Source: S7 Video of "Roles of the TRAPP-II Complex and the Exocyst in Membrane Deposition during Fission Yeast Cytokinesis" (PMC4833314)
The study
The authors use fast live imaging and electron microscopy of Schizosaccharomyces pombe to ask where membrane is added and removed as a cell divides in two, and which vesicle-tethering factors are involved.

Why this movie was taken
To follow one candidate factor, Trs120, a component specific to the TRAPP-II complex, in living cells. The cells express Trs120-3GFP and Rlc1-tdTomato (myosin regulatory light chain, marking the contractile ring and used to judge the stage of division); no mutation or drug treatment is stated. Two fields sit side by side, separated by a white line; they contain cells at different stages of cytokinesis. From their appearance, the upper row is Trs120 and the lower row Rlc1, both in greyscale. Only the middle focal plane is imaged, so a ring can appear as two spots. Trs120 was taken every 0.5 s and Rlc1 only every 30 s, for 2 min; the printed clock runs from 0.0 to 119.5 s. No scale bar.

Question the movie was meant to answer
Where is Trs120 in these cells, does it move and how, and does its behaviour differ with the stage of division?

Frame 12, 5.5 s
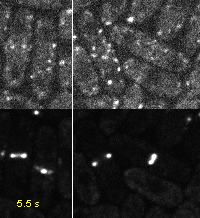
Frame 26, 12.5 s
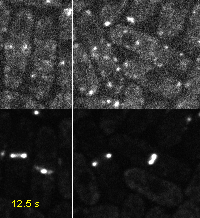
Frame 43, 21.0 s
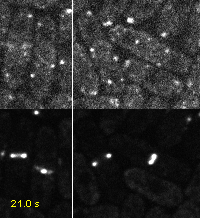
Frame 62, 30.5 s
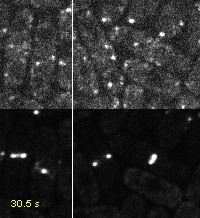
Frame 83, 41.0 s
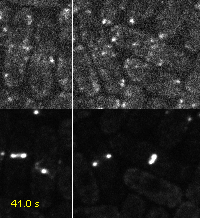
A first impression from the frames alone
A Trs120 punctum appears to cross the furrow from edge to edge, with a pause, and joins an occupied edge. The punctum near the first edge leaves at about 22.5 s, a bright spot lies further across by 27 s, and it reaches the opposite edge by 30.5 s. That edge then stays marked for over a minute. Motion along the division plane differs from the expected run down the long cell axis on actin cables. It could follow ring-associated or circumferential actin, or be a Golgi element drifting. The signal is weak around 23.5 s, so continuity is not perfect and one spot fading while another appears remains possible.

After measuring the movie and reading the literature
One Trs120 spot crosses cell, docks at ring
In one dividing yeast cell, one spot carrying the membrane-traffic protein Trs120 left a resting place beside the division plane, crossed the cell in two runs with a 3-second pause, and reached the opposite edge of the division ring; what moved it was not tested.

What cannot be settled comes first: this strain carries no actin, motor or cargo marker, one focal plane was imaged, and there is no second fast Trs120 movie. The cause of the movement is therefore untested, and the finding is 1 event in 1 of 1 wide-ring Trs120 cell.

As a fission yeast cell divides, membrane compartments are delivered to the contractile ring and furrow. The first reader thought one Trs120 spot left a ring edge, crossed the furrow with a pause and joined the other edge for over a minute, with doubtful continuity near 23.5 s.

The crossing itself is real. From frame 41 to 73 there is one candidate per frame and no gap, including the dim frames 48-51. Shuffled frame order gave no such track in 20 trials; the real movie gave this one. The spot covers about 2.5 um in 13 s, in runs of 0.2-0.5 um/s around a 3 s standstill (pixel size).

The start needs correcting. The spot had been parked about 0.6-1 um beside the division plane since the movie began, and a separate faint spot sits at the first ring edge. It then ran about 21 degrees off the plane, converging on the opposite edge: it crossed the cell beside the furrow, not along it. At that edge a faint resident was already present. The signal rises and loses most of the gain in 6-9 s, near the roughly 8 s stay the authors report, but does not fall to its earlier level, and it rises again at 46 and 52 s. Whether this spot stayed is unresolved.

A circumferential route would leave the focal plane by about 1.1 um where the spot is bright, and sliding on furrow membrane does not fit an off-plane path. My preferred account, at 55% and inferred, is a trans-/post-Golgi compartment pulled along an oblique actin cable. Trs120 accumulation depends largely on For3. Against it, the pace is well below the 1.2 um/s of Myo52 cargo and the path is only 70% efficient, so drift followed by capture remains a serious rival.

The tracker found no comparable crossing in 0 of 5 wide-ring Ypt3, Myo52 or Syb1 cells, a weak negative because spots are crowded and sensitivity was not measured. The paper reports Trs120 delivery and shows a long-axis example, but not this path; S4 Fig could not be opened. What is left as new is one unusual route for a known process. 3D tracking with an actin marker, with and without Myo52 or For3, would test it.

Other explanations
1. Golgi/endosomal element drifting or diffusing, then caught at the edge: about 33%. For: long parking, slow pace, 3 s standstill with a small backward step, single event. Against: random-direction walk P=1e-5, but that is post hoc and treats steps as independent; correlated drift is not excluded.
2. Two spots exchanged: about 5%. Against: one candidate in each frame, no gap; shuffled null 0/20. For: SNR dip at frames 48-51; merging with the resident after about frame 61.
3. Travel around the ring or on circumferential actin: about 3%. Against: that would put the spot about 1.1 um out of the imaged plane at mid-chord, where it is bright (amplitude 109, frames 52-58), and it starts off the plane. No z-stack to settle it.
4. Sliding along furrow membrane: about 3%. Against: about 0.5-1 um off the plane for most of the run; paper saw no obvious lateral Syb1 movement along the plane, though that is another protein.
5. Stage drift or duplicated frames: <1%. No repeated top-panel frame; a neighbouring bright spot moves only a few px.

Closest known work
PMC4833314 (source, opened), the nearest: same movie; Trs120 puncta move to the division site, For3-dependent accumulation, about 8 s dwell. Left as new: only the route, a slow cross-cell path with a pause, seen once.
PMC3386988 (opened, keyword passages): exocyst dots carried by Myo52 on actin cables at about 1.2 um/s to tips. Same transport class; other cargo and place, and faster.
PMC7814194 (opened, keyword passages): Cdc12-dependent mitotic F-actin cables, a possible alternative track; no Trs120 tracking in passages read.
PMC12574955 and PMC12132233: search openings only; path geometry not checked.

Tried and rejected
Two-spot exchange. Chance linking. Panel misregistration. Origin at the first ring edge (separate resident). Streaks in Ypt3, Myo52 and Syb1 kymographs: re-tracked and viewed, none a resolved crossing. A second spot near the first edge at frames 67-80 is first seen already at x=98-102 while the edge resident remains; not counted. My earlier reading that this spot had clearly gone by 9 s after docking is withdrawn: the edge signal falls but not to its prior level.

